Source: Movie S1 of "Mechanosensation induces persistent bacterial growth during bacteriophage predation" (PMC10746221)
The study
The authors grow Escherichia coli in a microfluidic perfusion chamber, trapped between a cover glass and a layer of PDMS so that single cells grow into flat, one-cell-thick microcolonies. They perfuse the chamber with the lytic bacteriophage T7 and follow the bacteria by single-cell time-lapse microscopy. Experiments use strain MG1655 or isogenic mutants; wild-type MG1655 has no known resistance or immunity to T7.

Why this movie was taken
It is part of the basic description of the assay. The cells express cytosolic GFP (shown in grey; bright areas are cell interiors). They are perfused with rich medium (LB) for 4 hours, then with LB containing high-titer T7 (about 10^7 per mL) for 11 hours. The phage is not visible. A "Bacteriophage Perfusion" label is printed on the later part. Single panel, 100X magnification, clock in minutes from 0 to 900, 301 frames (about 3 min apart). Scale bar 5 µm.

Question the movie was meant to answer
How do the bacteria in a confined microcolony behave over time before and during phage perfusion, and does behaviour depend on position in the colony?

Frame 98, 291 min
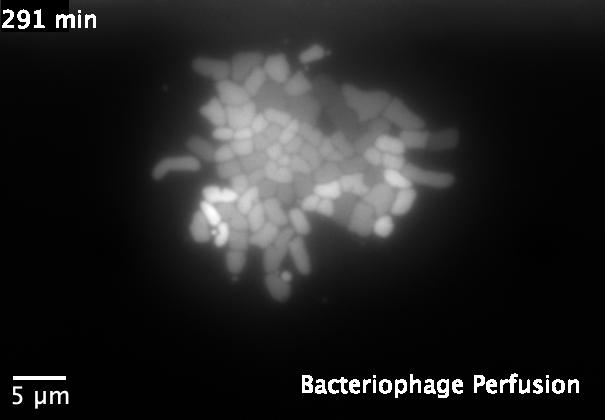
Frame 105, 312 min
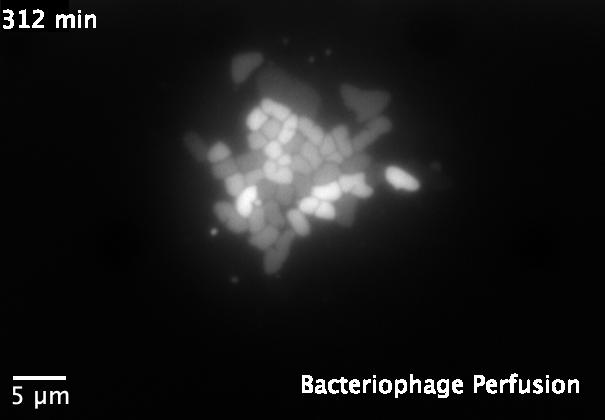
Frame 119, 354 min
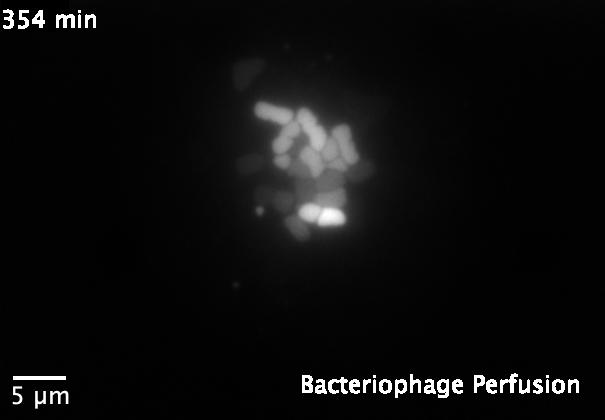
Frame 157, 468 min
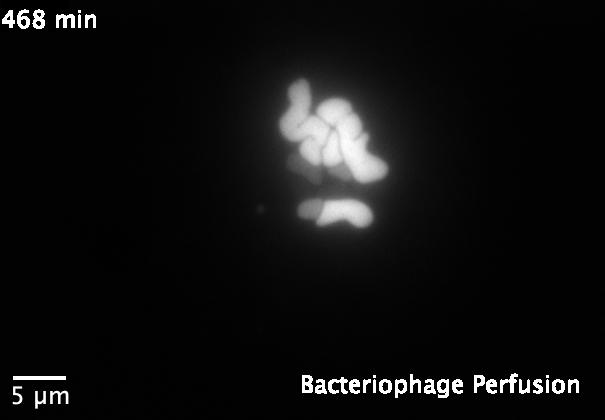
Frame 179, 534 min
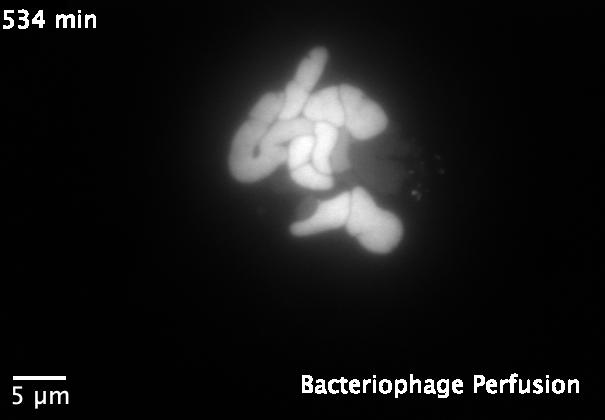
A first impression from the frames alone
Several separated core cells survive, which is many for independent mutations. Out of more than a hundred cells present at phage arrival, a few cells in at least two separated places in the former crowded core outlive the first attack and then regrow. Spontaneous resistant mutants should be rare in a clone this small and this young. The survivors come from the region where cells were smallest and had nearly stopped enlarging before phage arrived. Crowding-induced physiology may therefore have created the protected state, rather than only delaying phage access. A mutation early in the clone's history could mimic this if the survivors are closely related.

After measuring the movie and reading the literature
Scattered bacteria survive phage, probably not as mutants
In one squeezed bacterial colony, about 4 of roughly 200 cells, from four separate family branches, outlived a virus attack and regrew, which fits the temporary protection already described in the source paper better than resistance mutations.

What could not be tested comes first: nothing was sequenced, neither movie reports capsule or Rcs activity, and only one colony can be followed cell by cell.

The observation holds. At phage arrival the colony has roughly 200 cells. The cells that later regrow trace to 4 of about 204 segments, perhaps 4-6 cells, in two places. The lower pair holds one survivor: between frames 132 and 157 L doubles, while its neighbour hardly changes size and fades.

The first reader asked for lineage. Tracking, repeated with fresh seeds, puts the survivors in four different cells at frame 48. Earlier frames were followed by eye. Two lineages descend from each of the two cells at frame 1. A single shared mutation would therefore predate the movie and should have saved most of the colony. In both pairs where survivor and failed relative stayed visible, they share a mother. Separate mutations would need at least three events in about 200 cells. The regrown colony also shrinks again by 58-78%, depending on threshold. Temporary protection fits best.

Some measurements pull the other way. Three of the four survivor segments are neighbours, and two may be sister pairs that survived together, so survival is not independent of place or family. Some cells survive the second attack too, so partial heritable resistance in a few is not ruled out. Delay of phage by outer cells surely contributes, yet survivors stand exposed by about frames 119-132 and are still growing at frame 157.

Crowding as the cause is only partly supported. The tissue holding the survivors grew 20% in the hour before phage while the colony grew 93%, so it was slow but not stopped. Only 4 of 58 core segments survived, and their sizes were ordinary for the core. In Movie S2, cells that had no time to crowd persist where the ceiling is lowest.

The paper already states the main point: regrowth far too frequent for mutation, continued susceptibility, dependence on chamber height, none without capsule, and no phage bound to persisters. It proposes a stochastic step to explain why only a fraction persist. Its osmotic-shock gain in persistence is marked not significant in Fig 4F. The nearest other paper opened, PMC8509860, found non-genetic survivors beside lysing clones with T4.

What is left is the family-tree placement of four survivors in one colony. It is real, small and consistent with the authors' account, so interest is low.

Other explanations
1) One inherited mutation (about 3%). For: one clone. Against: the survivors' common ancestor predates frame 1, yet about 200 of 204 segments died; L/l and M/k differ.
2) Independent mutations (about 1%). For: separate places. Against: at least 3 events in about 200 cells versus under 10^-8 in bulk (paper); second lysis. Not sequenced.
3) Access delay alone (about 9%). For: rim-to-centre killing; 4 of 4 survivors central and 3 of 4 adjacent. Against: survivors are exposed by about frames 119-132 and still growing at 157, over an hour later; Movie S2 single cells persist.
4) In-plane crowding or slow core growth as main inducer (about 10%; about 30% as contributor). For: patch +20% versus colony +93%. Against: of 58 segments within 80 px of the centre only 4 are survivors; sizes ordinary for the core; Movie S2 surviving cells sat at no higher local density beyond x = 150 px (about 2.6-3.3 neighbours versus 3.6-4.3). In the far-left bin it was 2.45 versus 2.0, the opposite direction, with about 1 dying cell. Overlap measure, not tracking.
5) Low receptor or another stochastic state (about 8%). Known for T4. Untested here.
Percentages overlap because delay and crowding can add to capsule.

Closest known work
Nearest: PMC10746221 (source, opened; text, Figs 1-4, supplement text). Same: survival too frequent for mutation, survivors still susceptible, mechanical cause. Differs: counts colonies, not cells within a colony, and blames ceiling compression.
PMC8509860 (opened at passages): E. coli and T4 in a mother machine; non-genetic survivors beside lysing clones, linked to low OmpC; duplicating cells with some progeny lysing (its Fig 4C legend). Differs: other phage and refuge.
PMC12528386 (abstract only): confinement widens cells and activates Rcs; no phage in the abstract.
PMC3386622 (opening only): theory of microcolony vulnerability.
Left as new: only the family-tree placement of 4 survivors in one colony.

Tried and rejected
Watershed in checks failed or over-split; not used. Flow before about frame 30 drifts off cells. Survivors as the smallest cells: rejected. Absolute GFP brightness: unusable. M's early outline and the A/B boundary: unreliable. Movie S2 density test: weak, and reversed in one bin.

